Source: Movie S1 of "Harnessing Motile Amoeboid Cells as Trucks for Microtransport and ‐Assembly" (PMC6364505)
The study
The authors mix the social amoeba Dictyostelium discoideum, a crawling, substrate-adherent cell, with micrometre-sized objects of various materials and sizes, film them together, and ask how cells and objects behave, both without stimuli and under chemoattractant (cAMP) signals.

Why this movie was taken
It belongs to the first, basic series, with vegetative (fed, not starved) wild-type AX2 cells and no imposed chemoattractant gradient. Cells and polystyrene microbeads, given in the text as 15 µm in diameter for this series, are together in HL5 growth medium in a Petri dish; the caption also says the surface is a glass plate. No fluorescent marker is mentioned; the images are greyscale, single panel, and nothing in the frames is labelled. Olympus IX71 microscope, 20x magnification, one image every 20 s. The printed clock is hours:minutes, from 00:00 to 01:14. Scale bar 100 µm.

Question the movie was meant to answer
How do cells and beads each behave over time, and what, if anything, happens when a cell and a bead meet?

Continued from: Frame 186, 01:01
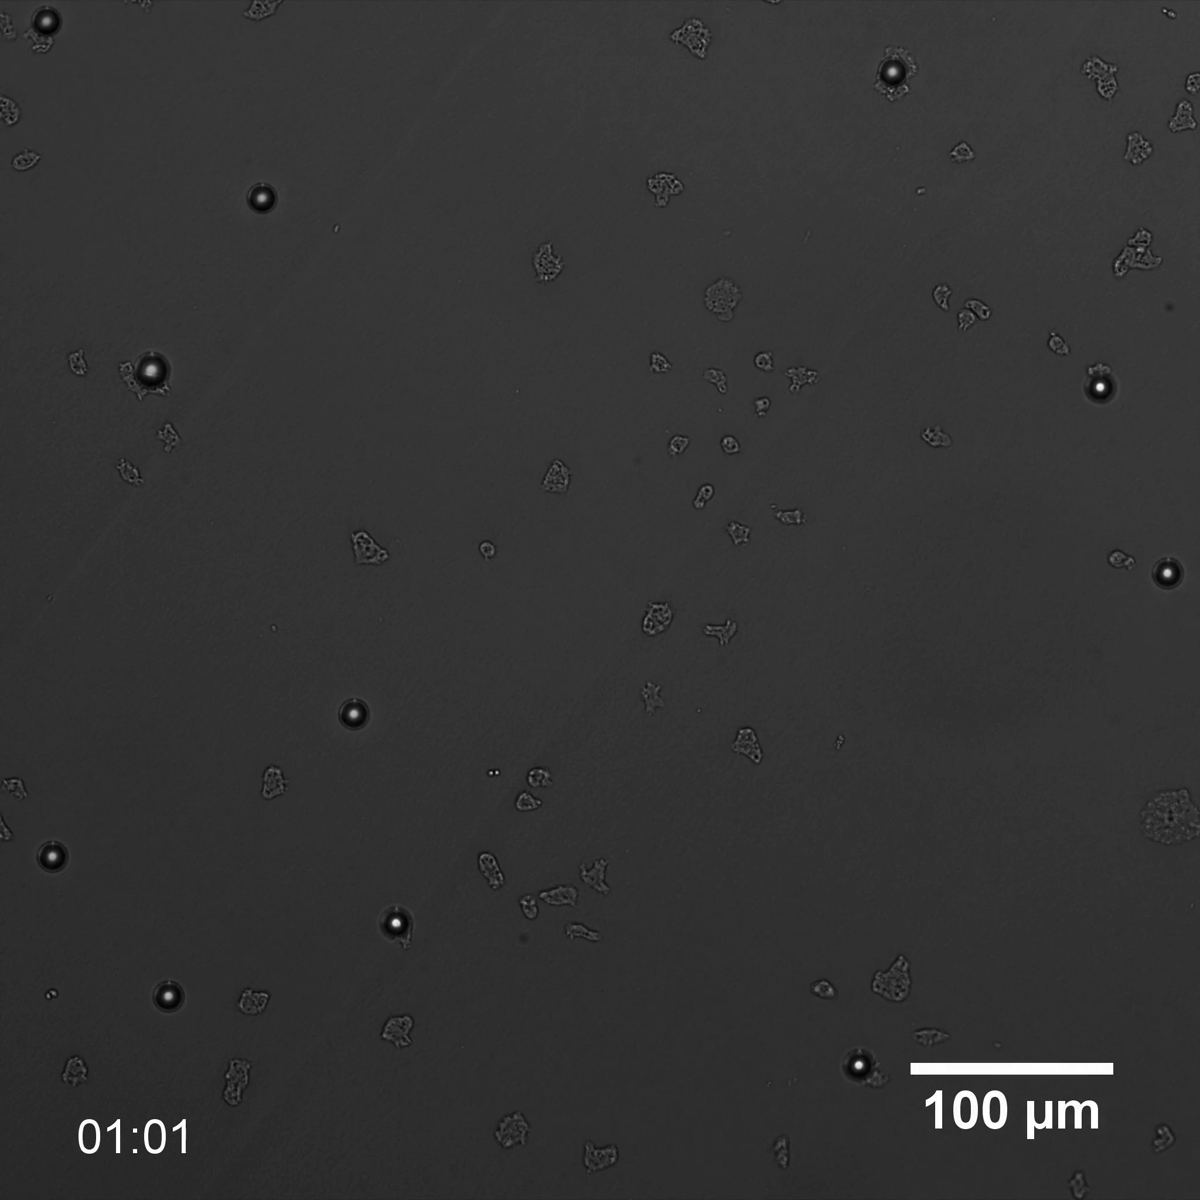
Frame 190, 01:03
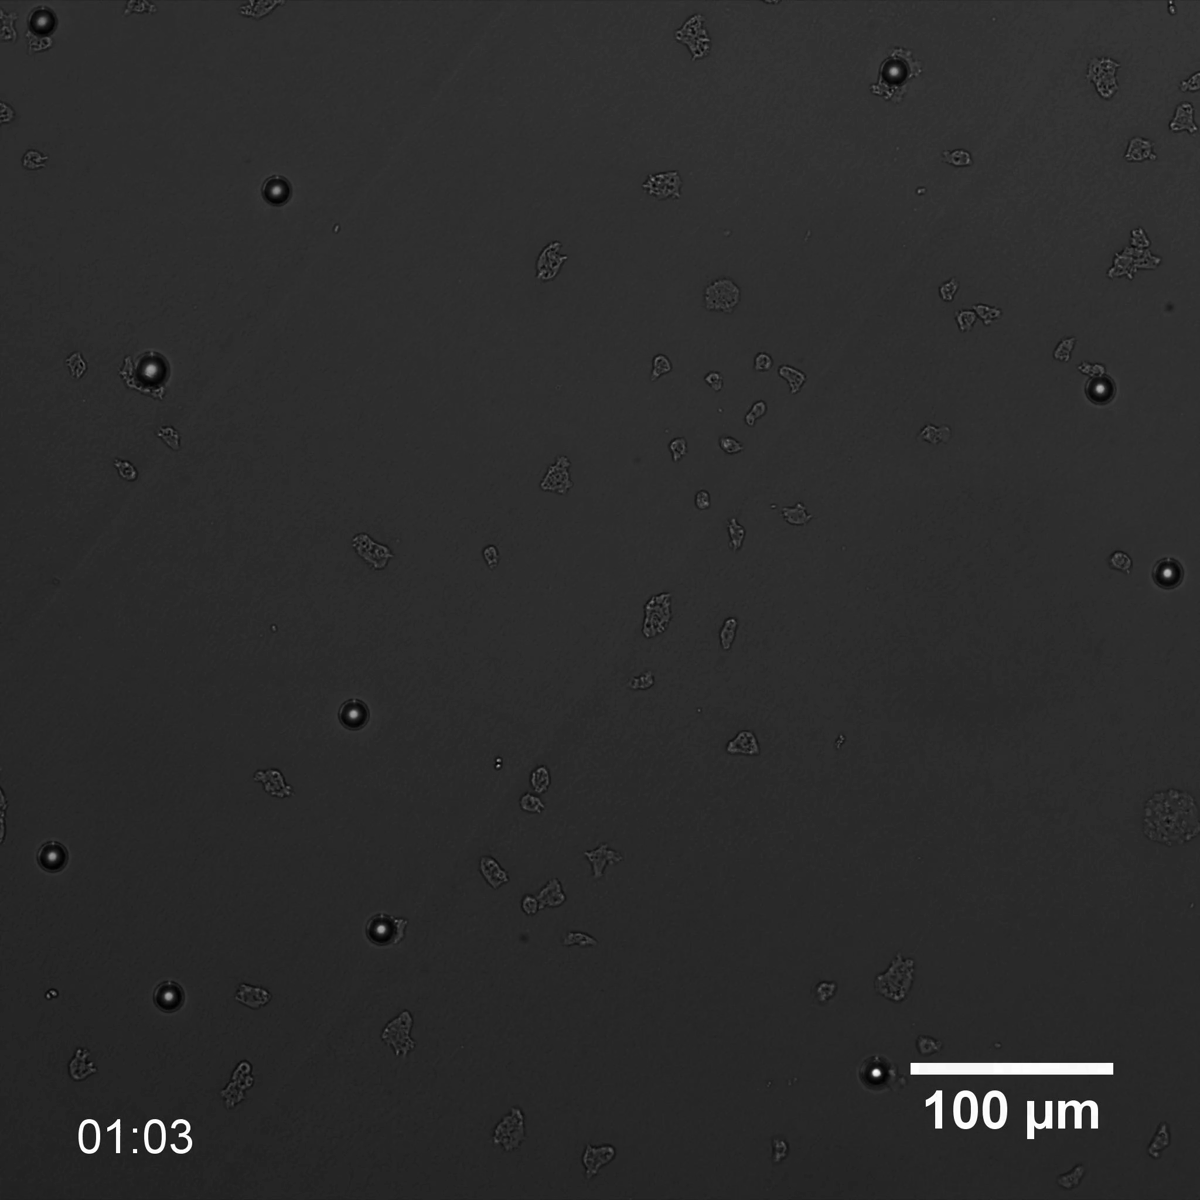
The carriers still differ mainly in how long they keep one direction. The bottom bead first dips, then moves right, for about 9 µm, toward the side where its cell lay. That cell is now almost entirely covered, so the bead was probably drawn over it, or the cell slid beneath. The lower-centre bead does the reverse: it moves about 8 µm left and down, mostly in the first 40 s, then nearly stops, leaving its cell exposed on the right, as expected if the bead was pushed or rolled off that side. The other cell-associated beads barely move despite continued reshaping, and the unaccompanied beads stay still.

The bead travelling in from the left advances another 8 µm right and slightly upward, at 5 to 6 µm/min, with no cell exposed. Its even pace contrasts with every visibly carried bead and still fits drift.

In the central group, one small cell rounds up from a dumbbell while another narrows into one, again showing that a waist need not mean fission.

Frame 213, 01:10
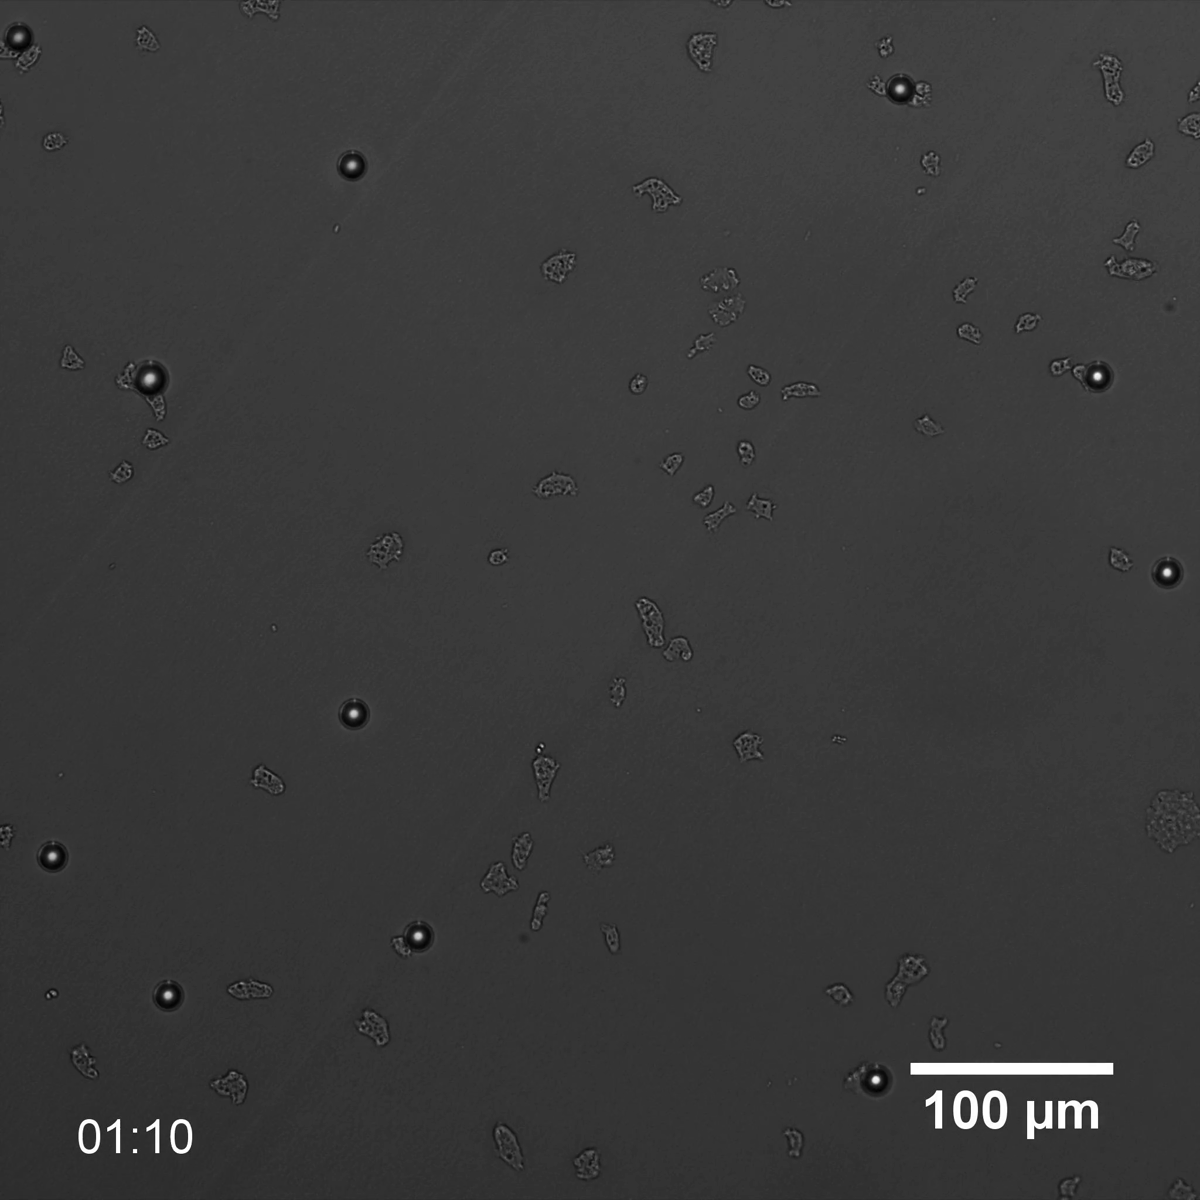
Two large amoebae divide almost together, each apparently into four. The cell spread beneath the top-right bead breaks up into four bodies around the bead by 01:06; the uppermost lets go by 01:08 and crawls free, while the other three keep hold and the bead moves about 9 µm down, away from the released cell. The broad disc above the central group is still rounded at 01:05, becomes four-lobed by 01:06, and by 01:10 has pulled into two main bodies, each probably two joined daughters. Rounding or spreading followed by four-way furrowing is what mitosis of multinucleate cells would give, with traction probably drawing daughters apart. The small cell just below the disc crawled in and is not a daughter.

The lower-centre bead travels about 18 µm right, mostly between 01:04 and 01:06, exposing its cell on the other side, as if it crossed over. The top-left bead moves about 14 µm left and down. The bottom bead loops right, left and back, for only 4 µm net. The travelling bead keeps roughly 5 to 6 µm/min for another 39 µm, with no carrier seen. Near the lower centre, the two bodies of the dumbbell have come back together as one outline, so that cell had not finished dividing. Unaccompanied beads stay still.

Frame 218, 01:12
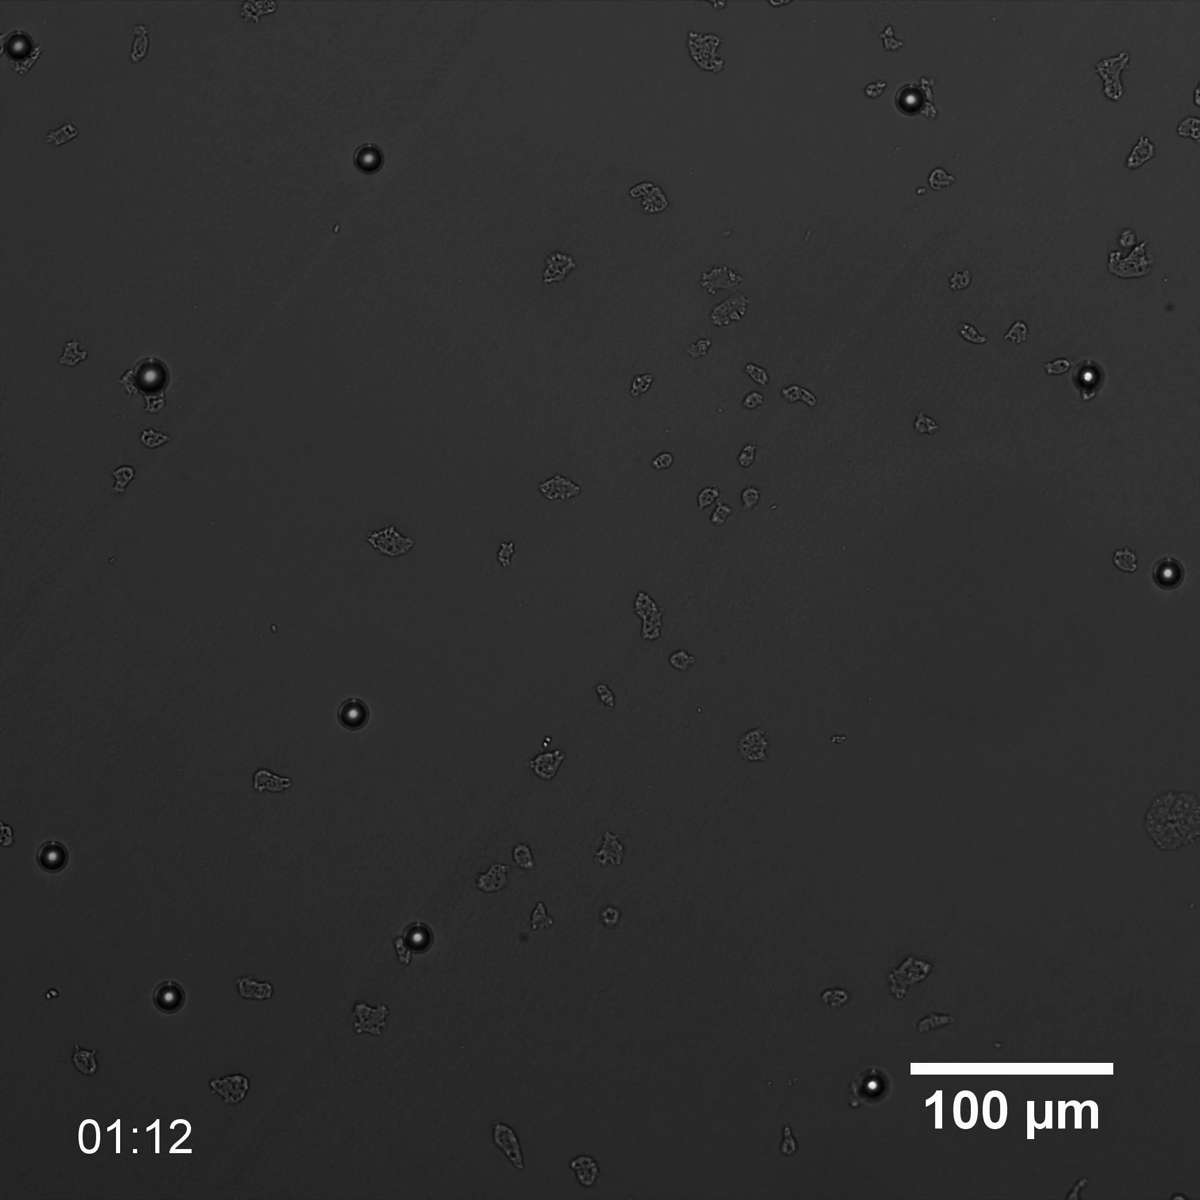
A second daughter now leaves the top-right bead. The left cell comes free and stays behind, while two cells on the right keep contact as the bead moves about 8 µm down and right, mostly in the last 20 to 40 s. The daughters crawl independently, so each apparently inherits its own grip on the bead, and release on one side probably ends a tug-of-war that the cells on the other side then win.

The right-hand bead shifts about 5 µm left, mostly late, and its cell, exposed beside it before, now shows only a tip below, so the bead was probably drawn over it. The travelling bead covers another 9 µm at about 5 µm/min, still without a visible carrier. Unaccompanied beads stay still.

The two bodies from the disc above the central group lie side by side and almost touch at one end, so a link may remain. The giant cell at the right edge changes only from a slightly ragged to a smoother outline. It has been close to circular for some time, so this more likely reflects fewer protrusions than mitotic rounding.

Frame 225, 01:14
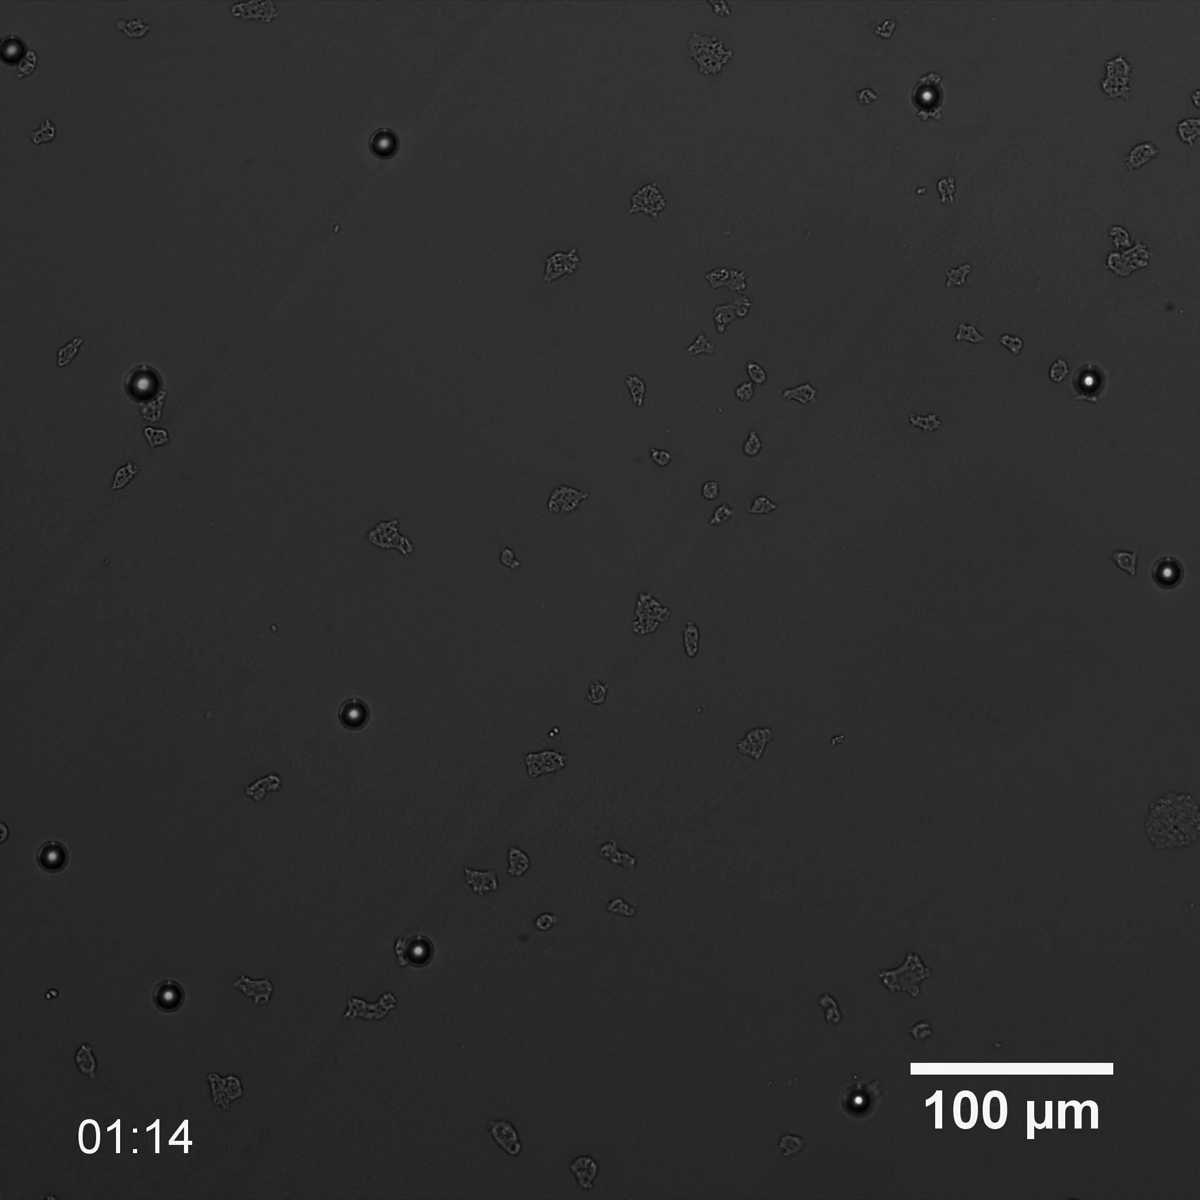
The carriers end the movie still switching between grip, slip and retrieval. The top-right bead moves about 8 µm right, and its two remaining daughter cells, side by side before, now sit above and below it, on opposite sides, while both released cells stay behind.

The bottom bead goes about 13 µm left and down over the side where its cell lay, exposing protrusions on the opposite side, then is drawn back some 4 µm. That return suggests the adhesion survived. The largest bead shifts about 5 µm over a previously exposed margin. The travelling bead adds 11 µm, making roughly 190 µm since 00:38 at near-constant speed and heading. No cell ever showed beside it, and free particles have drifted the same way, so it was probably carried by slow flow or tilt rather than by an amoeba.

Four unaccompanied beads hold still, even the far-right one with an amoeba nearby, so proximity without contact is not enough. Overall, cells appear to move beads by adhesion and actomyosin traction, without visible engulfment.

The two bodies from the disc form an arch joined at one end, so their cytokinesis is still incomplete. The giant cell stays round and undivided.

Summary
Vegetative Dictyostelium amoebae crawl without a shared direction and, where they touch polystyrene beads, move them. They probably do so through the non-specific adhesion (PMC3432024) and actomyosin traction they use on the substrate. Several pairs existed at 00:00, and their beads shifted by 00:03. The cells towed, pulled, pushed or apparently slid beneath their loads, with frequent stalls and reversals. One small cell reached the largest bead by 00:09. That bead then travelled left and up, was taken over by a large cell by 00:38, and ended about 80 µm from its start. The bottom bead wandered up to 37 µm away yet finished about 4 µm from its origin. Three lone beads stayed put. I saw no completed engulfment.

Four broad cells split into about four bodies each: one at the upper right (00:18–00:35), one in the upper centre (00:31–00:43), and two almost together at 01:05–01:08, one of them directly beneath the top-right bead, whose daughters then shared or released it. The last of these, above the central group, was still partly joined at 01:14.

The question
The movie answers the behavioural question clearly, but the mechanism only partly. Cells wander, reshape and divide. Beads without cells stay still or glide passively: the far-right bead (about 28 µm straight to the right, stopping dead just after 00:06) and the one that entered from the left at 00:33 (about 190 µm from 00:38). Contact usually leads to lasting association and irregular bead transport. The best evidence is the encounter at the largest bead (00:09–00:29), where a bead at rest was moved left, against the drift, and the pushing, retrieval and reversals at the other beads, which a one-way drift cannot explain. A nearby cell without contact does not move the far-right bead. In the paper's cell-free bead movie, in another buffer, settled beads do not move in 89 minutes, so the still beads here may simply be stuck. Adhesion is inferred, rolling cannot be seen on smooth spheres, and cells beneath beads are mostly hidden.

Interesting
1. The bead entering from the left and several free particles all move right and slightly upward, the bead at about 5 µm/min and the particles at 2–3 µm/min. Slow flow near the surface or a tilted dish is likely (fairly confident); one hidden crawler is much less so, because every bead with a visible carrier stalls and reverses. Test: tracer particles and cell-free beads in the same dish, and a membrane-labelled strain.

2. Two or more amoebae on one bead may oppose each other. The bottom bead advanced after one of two cell bodies let go (00:43), the largest bead after a small cell left (00:48–00:57), and the top-right bead after daughters released it (01:07, 01:12). Tug-of-war is plausible and moderately supported. Test: compare bead speed and persistence with one or two labelled carriers, plus traction-force microscopy.

3. Broad cells split into about four bodies, one of them through a ring of lobes around a central hole. Multinucleate cytokinesis by several furrows, as described in fused Dictyostelium cells (PMC7349700), is likely, but nuclei are not seen. Narrow waists are a poor guide, since some dumbbells rejoined. The giant cell at the right edge neither travels nor divides through 01:14; cell-cycle stage, poor polarity or ill health could explain it (uncertain). Test: histone–RFP with a myosin II or cortexillin reporter, and longer filming.

